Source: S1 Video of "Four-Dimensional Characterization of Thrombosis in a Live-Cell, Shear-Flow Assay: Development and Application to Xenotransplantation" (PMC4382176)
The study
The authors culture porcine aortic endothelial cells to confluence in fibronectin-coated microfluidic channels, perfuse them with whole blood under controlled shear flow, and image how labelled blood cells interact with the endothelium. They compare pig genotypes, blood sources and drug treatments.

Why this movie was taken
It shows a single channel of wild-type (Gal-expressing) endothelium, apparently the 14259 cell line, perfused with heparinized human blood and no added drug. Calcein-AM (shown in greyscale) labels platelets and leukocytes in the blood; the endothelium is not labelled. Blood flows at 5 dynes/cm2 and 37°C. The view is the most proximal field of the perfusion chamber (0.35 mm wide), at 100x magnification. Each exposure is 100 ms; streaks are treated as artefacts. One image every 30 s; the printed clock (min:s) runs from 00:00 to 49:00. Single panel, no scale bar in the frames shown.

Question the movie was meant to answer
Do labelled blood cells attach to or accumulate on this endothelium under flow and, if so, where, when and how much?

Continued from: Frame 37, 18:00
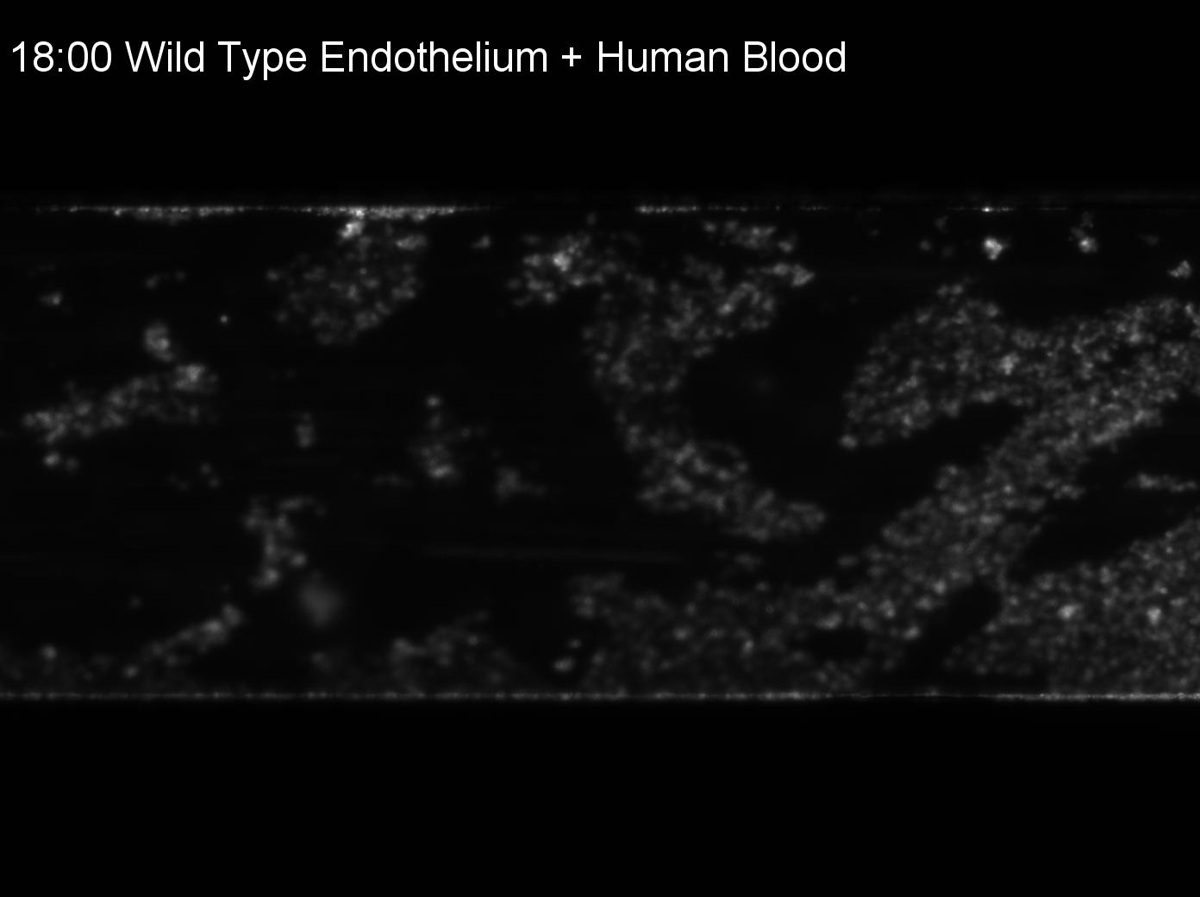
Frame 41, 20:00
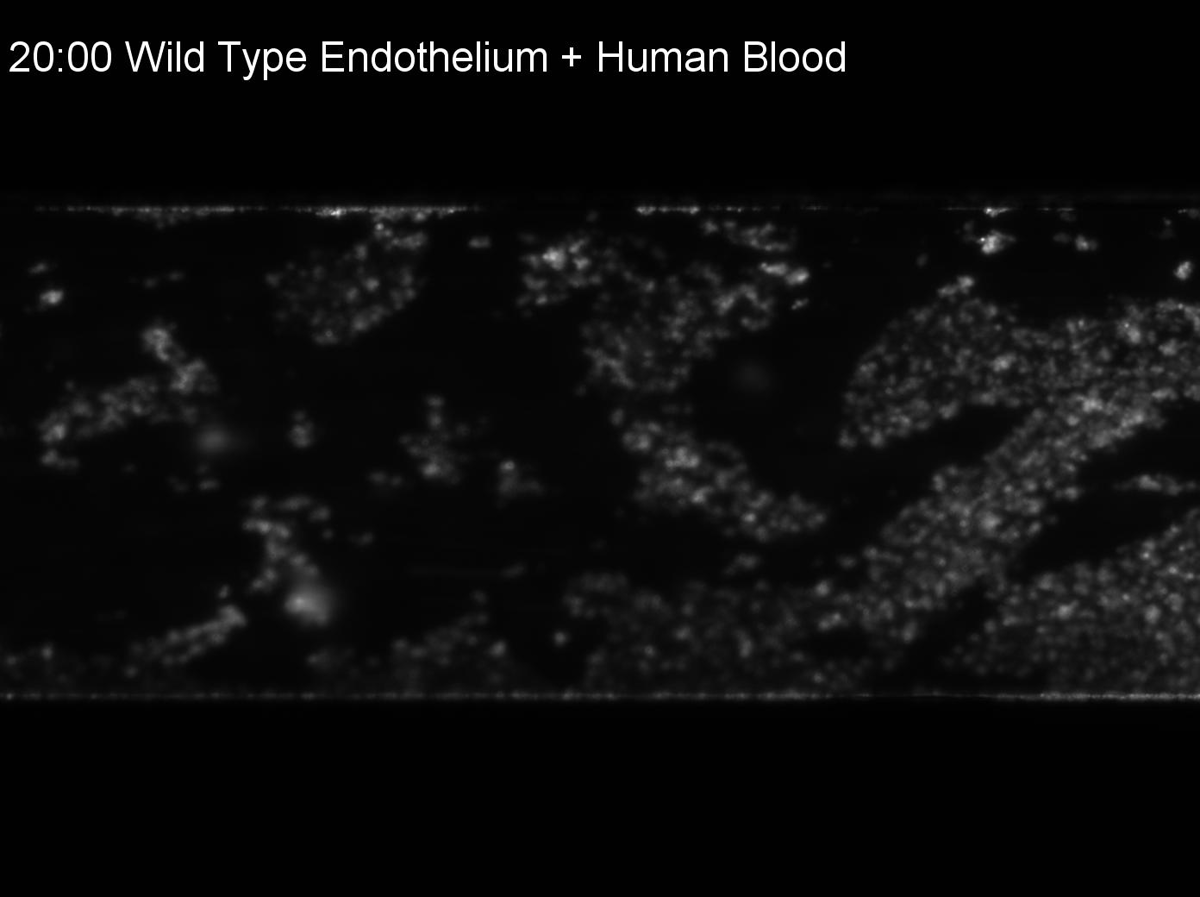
The central platelet patch has come apart at its sparse waist: the bridge is intact at 18:30, but by 19:00 a gap of roughly 10 to 15 µm separates the two ends, and it stays open. Flow may have torn loose weakly held platelets, or activated platelets may have retracted as they pulled together through αIIbβ3 and actomyosin. The denser clumping within the remnants fits retraction, though sharper focus contributes. So the large patches are less fixed than I said.

Platelets meanwhile keep building locally. The blurred body beside the two-armed cluster has stayed for over two minutes, brightened and become joined to the arm, so it is probably a growing aggregate standing above the carpet. A short clump at the edge of a large patch also brightens.

Reversibility continues: a bright side-wall clump leaves by 18:30, and the new single platelet leaves by 19:00. A faint, stationary blurred body near the central patch may be tethered above this surface or held on the opposite wall; another, beside an outlying cluster, is too recent to judge.

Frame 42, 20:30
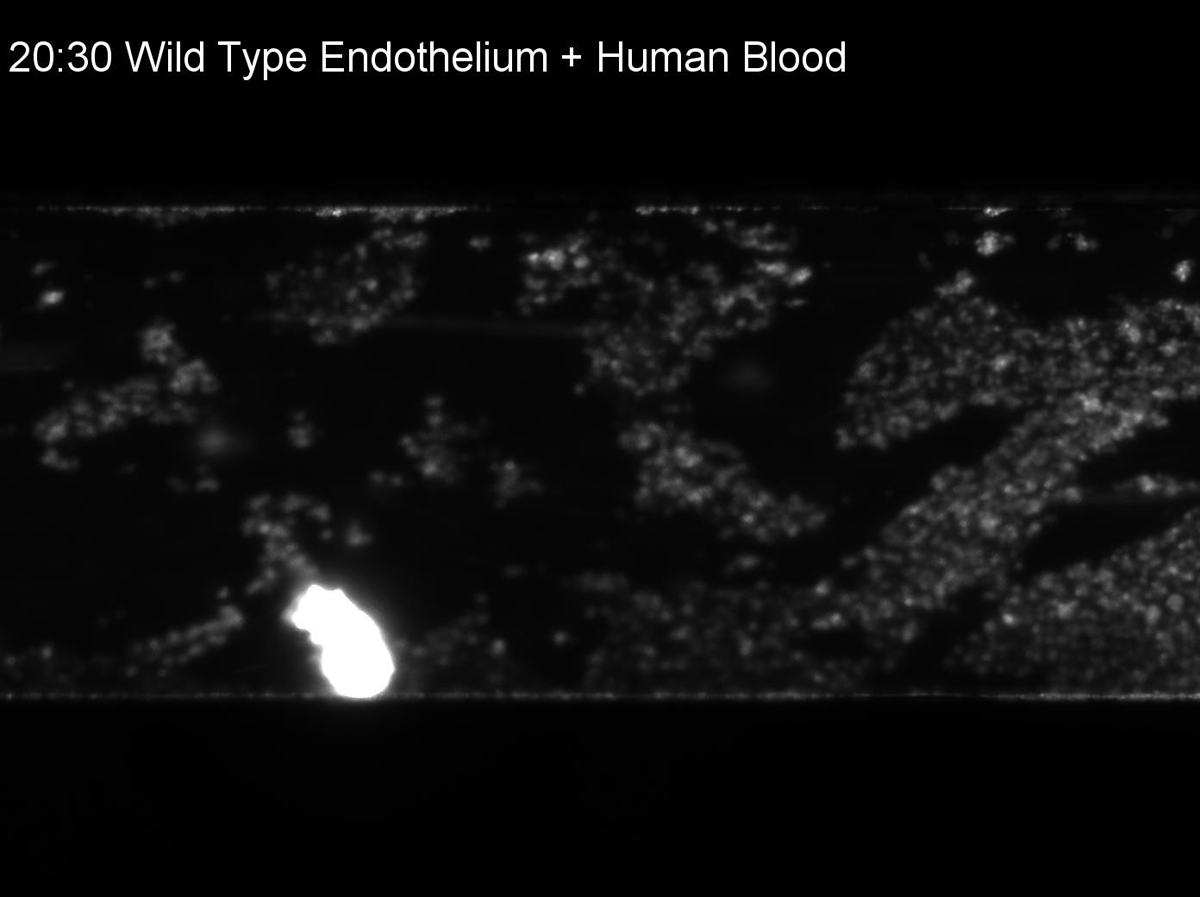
A very large labelled clump has lodged on the growing aggregate at the two-armed platelet cluster, reaching from there to the side wall. It is roughly 100 µm long and 50 µm wide, although saturation inflates its outline. Its lobed edge is not smeared along the flow, so it was nearly stationary during the exposure, unlike the bodies swept past earlier.

Platelets joining singly had built this aggregate over minutes, so such a jump within 30 s suggests capture of a preformed mass, probably an embolus of platelets and leukocytes from upstream. The aggregate, standing above the carpet, may have snagged it through activated αIIbβ3 and fibrinogen, or P-selectin–PSGL-1 if leukocytes are present; slower flow beside the wall may help. Only later frames can show whether it holds.

Away from the clump, the visible patches keep their outlines. A small foothold beside the cluster has brightened, probably by a few platelets, and both faint blurred bodies stay put, supporting tethering.

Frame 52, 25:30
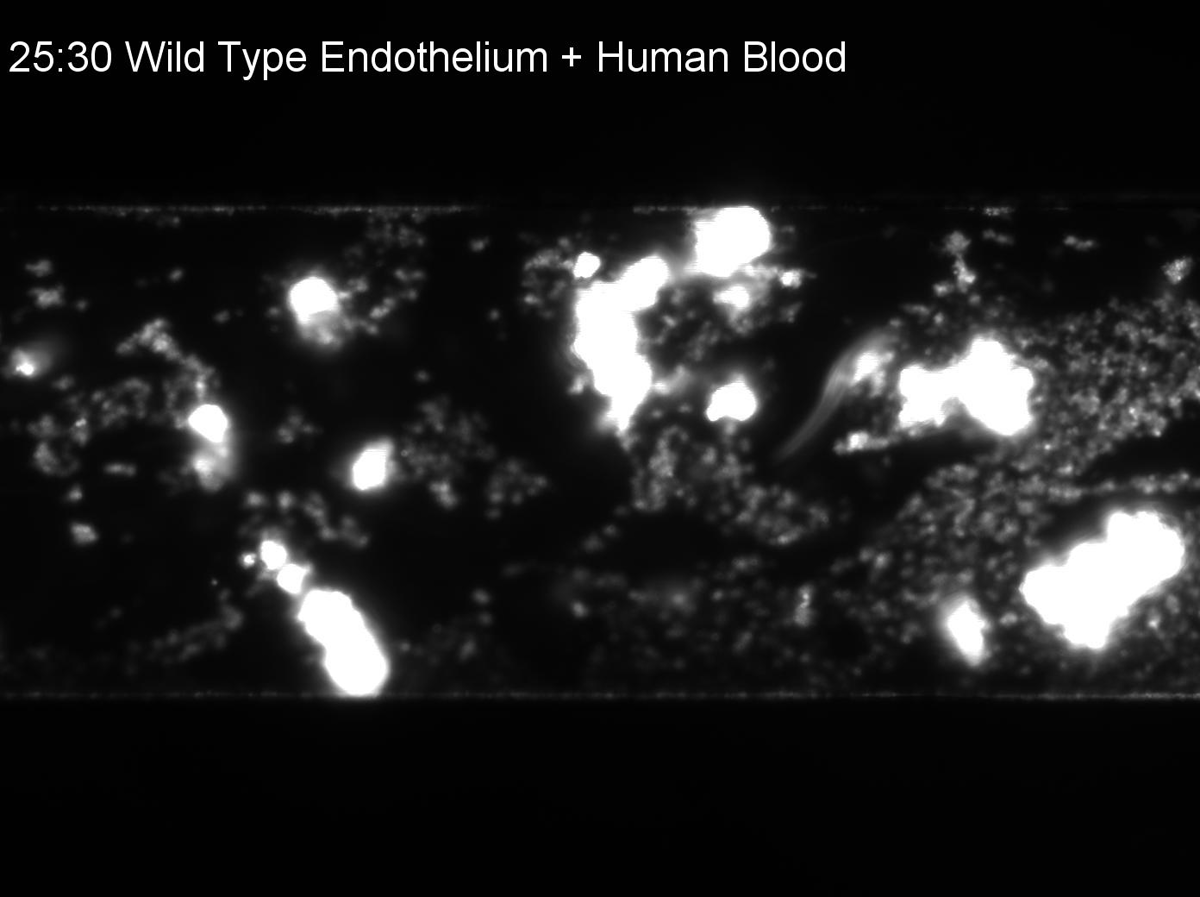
Thrombosis has moved from slow platelet consolidation to rapid build-up of large aggregates. The first clump has kept its place and much of its shape for five minutes, so it was firmly captured. A second mass over 100 µm long is on the side-wall patch toward the upstream end by 21:30, and a two-lobed one of similar length is on the neighbouring patch by 23:30; each appears between consecutive exposures, which favours embolus capture. This is the most proximal field, so the emboli may form at the inlet or in tubing.

On the central patch, aggregates grow locally instead: small foci at 22:30 and 23:00, the first perhaps itself a small captured clump, enlarge and largely merge by 25:30. Both blurred bodies become bright aggregates, confirming that they were tethered. Activated αIIbβ3, ADP and thromboxane probably drive this despite heparin; leukocytes may contribute.

The platelet carpet coarsens and thins at the tip beside the two-lobed mass, suggesting retraction or detachment, while a new aggregate builds at that tip. A curved tail running from it into the gap downstream is probably a passing cell: similar curved streaks at 23:30 and 25:00 bend beside deposits and are gone by the next exposure. The masses therefore now stand tall enough to deflect the blood around them.

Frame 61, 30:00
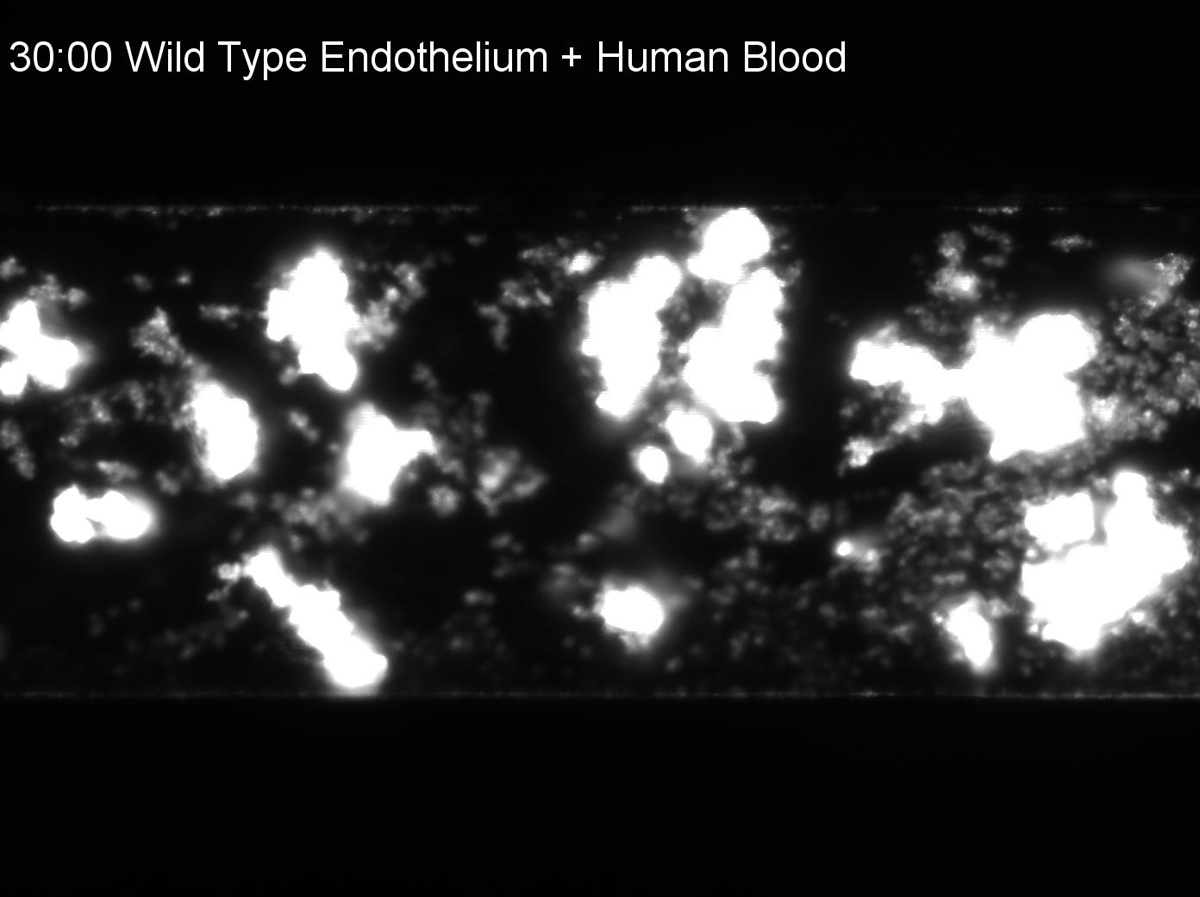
Platelets are now building thrombi at many sites at once, mostly on existing aggregates. Those at the small clusters enlarge steadily, and foci beside the central mass merge between 26:00 and 28:00 into a second mass. Adhesion to bound platelets now appears to outpace adhesion to the surface, probably sustained by αIIbβ3, ADP and thromboxane.

Capture also continues: a compact body lodges near an outlying cluster by 27:00 and gains a partner by 29:00, while the two-lobed mass gains a large lobe between 28:30 and 29:00. Another focus appears at 27:00 on sparse platelets toward the side wall and grows.

The beads beside the first captured clump fuse into a continuous cord by 28:00, and the clump then narrows, suggesting compaction or erosion. The platelet carpet around the masses is more broken, consistent with retraction or loss.

Faint curved streaks at 26:30 and 28:00 follow one S-shaped path through the gap between the central and two-lobed masses and vanish by the next exposure. They are cells in transit, so blood is being steered between thrombi, which probably raises shear locally where the gap narrows.

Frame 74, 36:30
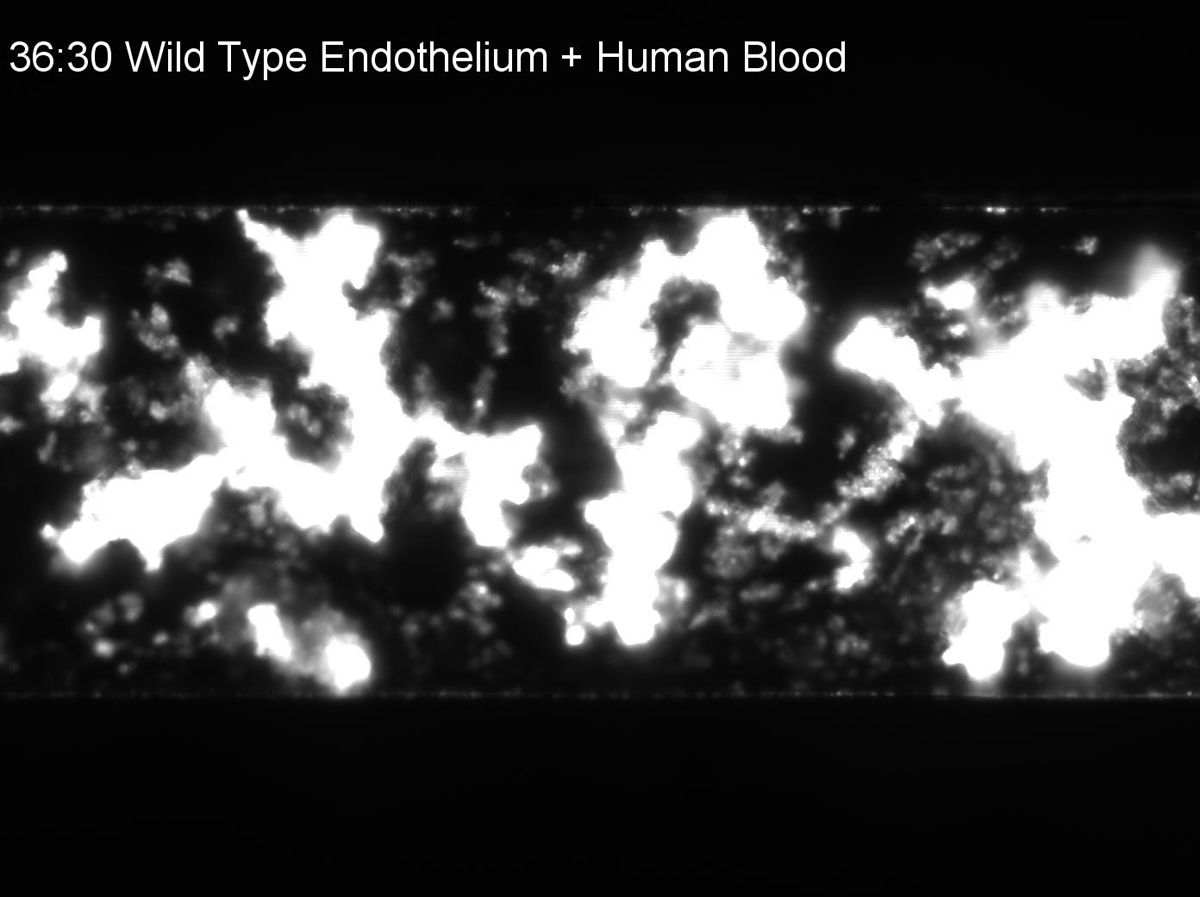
Platelet thrombi are linking into branching masses across much of the channel, by rapid growth at the edges of existing deposits. The two large upstream masses, on the side-wall and neighbouring patches, join by 31:00, as do two aggregates toward the downstream end. The captured pair near an outlying cluster enlarges and joins that downstream network by 33:30. A focus that starts on sparse platelets at 31:00 is compact by 32:00 and bridged to the network by 35:30, so local recruitment, probably with capture of small aggregates, can build a thrombus within minutes. Between 35:30 and 36:30 foci beyond the central masses fuse into a long column. Saturation may exaggerate some contacts.

These masses probably narrow the flow path and locally raise shear, which in other work favours von Willebrand factor–GPIb capture; thrombus height is not visible here.

Turnover continues: the first captured clump breaks into two smaller bodies, so its hold was only partly durable, consistent with erosion or contraction. Some surface still carries few platelets.

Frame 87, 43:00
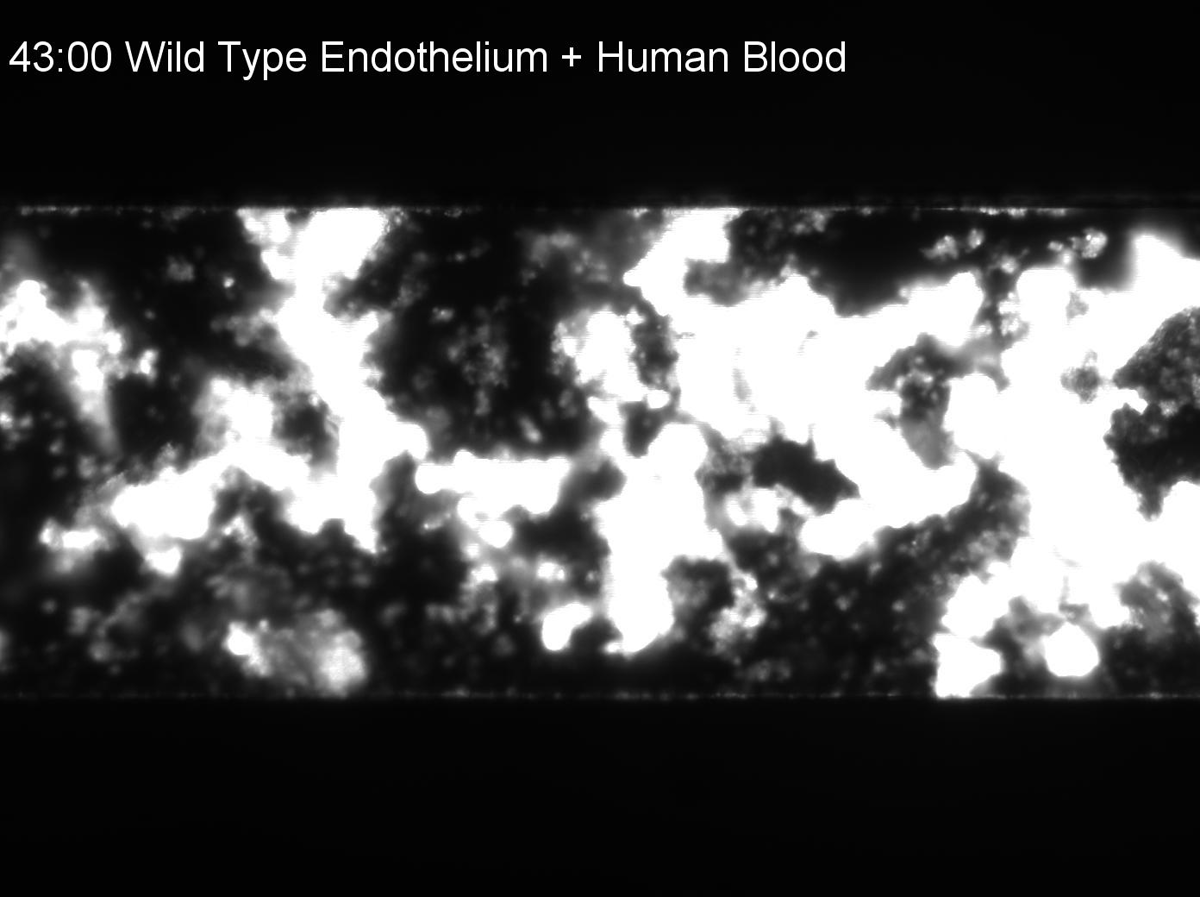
The platelet thrombi are now remodelling as they grow: masses contract, break and rejoin, and net gain is confined mainly to the upstream half of the view. Overall expansion has slowed, with little net change until about 38:30 before it picks up again. The central ring-shaped mass loses its arms, leaving a separate side-wall piece by 41:00, while its core gains a large lobe between 40:00 and 41:00. The neighbouring upstream network's arm frays at the same time, so fragments may have been recaptured alongside arrivals from the blood. A bridge spans the gap by 40:00, and by 43:00 the two masses are nearly continuous.

Between them and the side wall, a granular platelet band draws in and disappears by 38:30 as an adjacent focus rounds up; the focus then enlarges, meets a second deposit and joins the central mass. Platelet actomyosin pulling through αIIbβ3 and fibrinogen probably gathers the loosely anchored carpet, although retracting endothelium or peeling by flow could contribute.

At the downstream end the network thins, and the first captured clump's two remnants fade into a granular patch. Erosion is likeliest there, but calcein leaking from dying platelets could look similar; the large upstream masses may also intercept arriving platelets. Linking is therefore not permanent.

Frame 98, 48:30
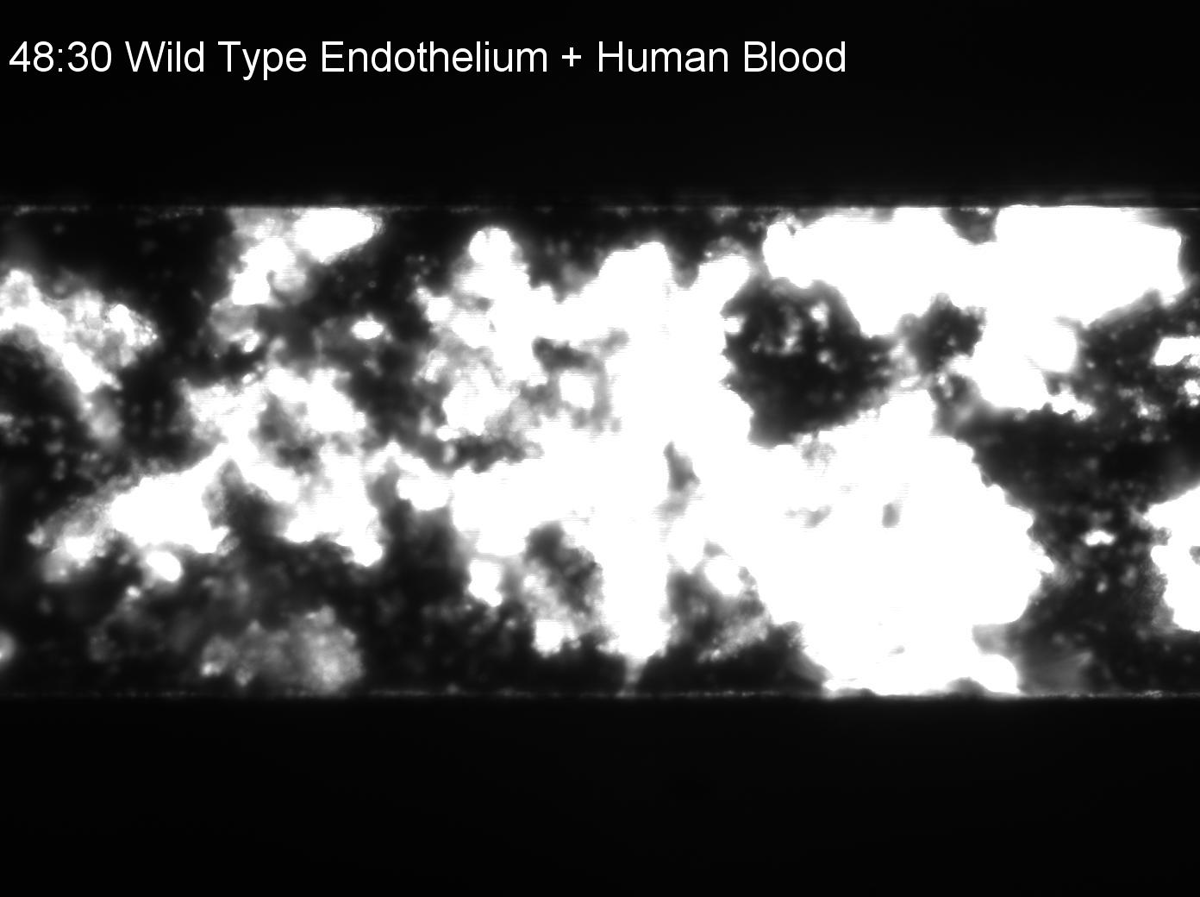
The platelet thrombi are tearing and being displaced downstream while they contract, with recruitment continuing. The central and neighbouring masses fuse by 45:00, while a deposit along one side wall at the upstream end thickens quickly from 43:30 to 46:00. At about 45:00–45:30 the fused mass parts from an upstream piece, which stays behind, and material gathers into a compact body roughly 200 µm across against the other side wall. Its upstream edge then moves about 25 µm downstream by 48:30. From 46:30 a hole opens between this body, the central mass and the first side wall's deposit. By 48:30 it is over 100 µm wide, and that deposit has nearly separated.

The uncovered surface carries only sparse platelets, so these masses probably had few firm anchors and spanned much of it. Platelet actomyosin pulling through αIIbβ3 and fibrinogen probably supplies tension. Movement along the flow, away from an anchored upstream piece, suggests that drag on the large mass also helps tear weak links; the frames cannot weigh the two.

Near mid-view, small foci at 46:00 grow and join the central mass by 48:30, so recruitment or recapture continues. The thinner downstream network dims and breaks from its side wall, again consistent with erosion or calcein loss.

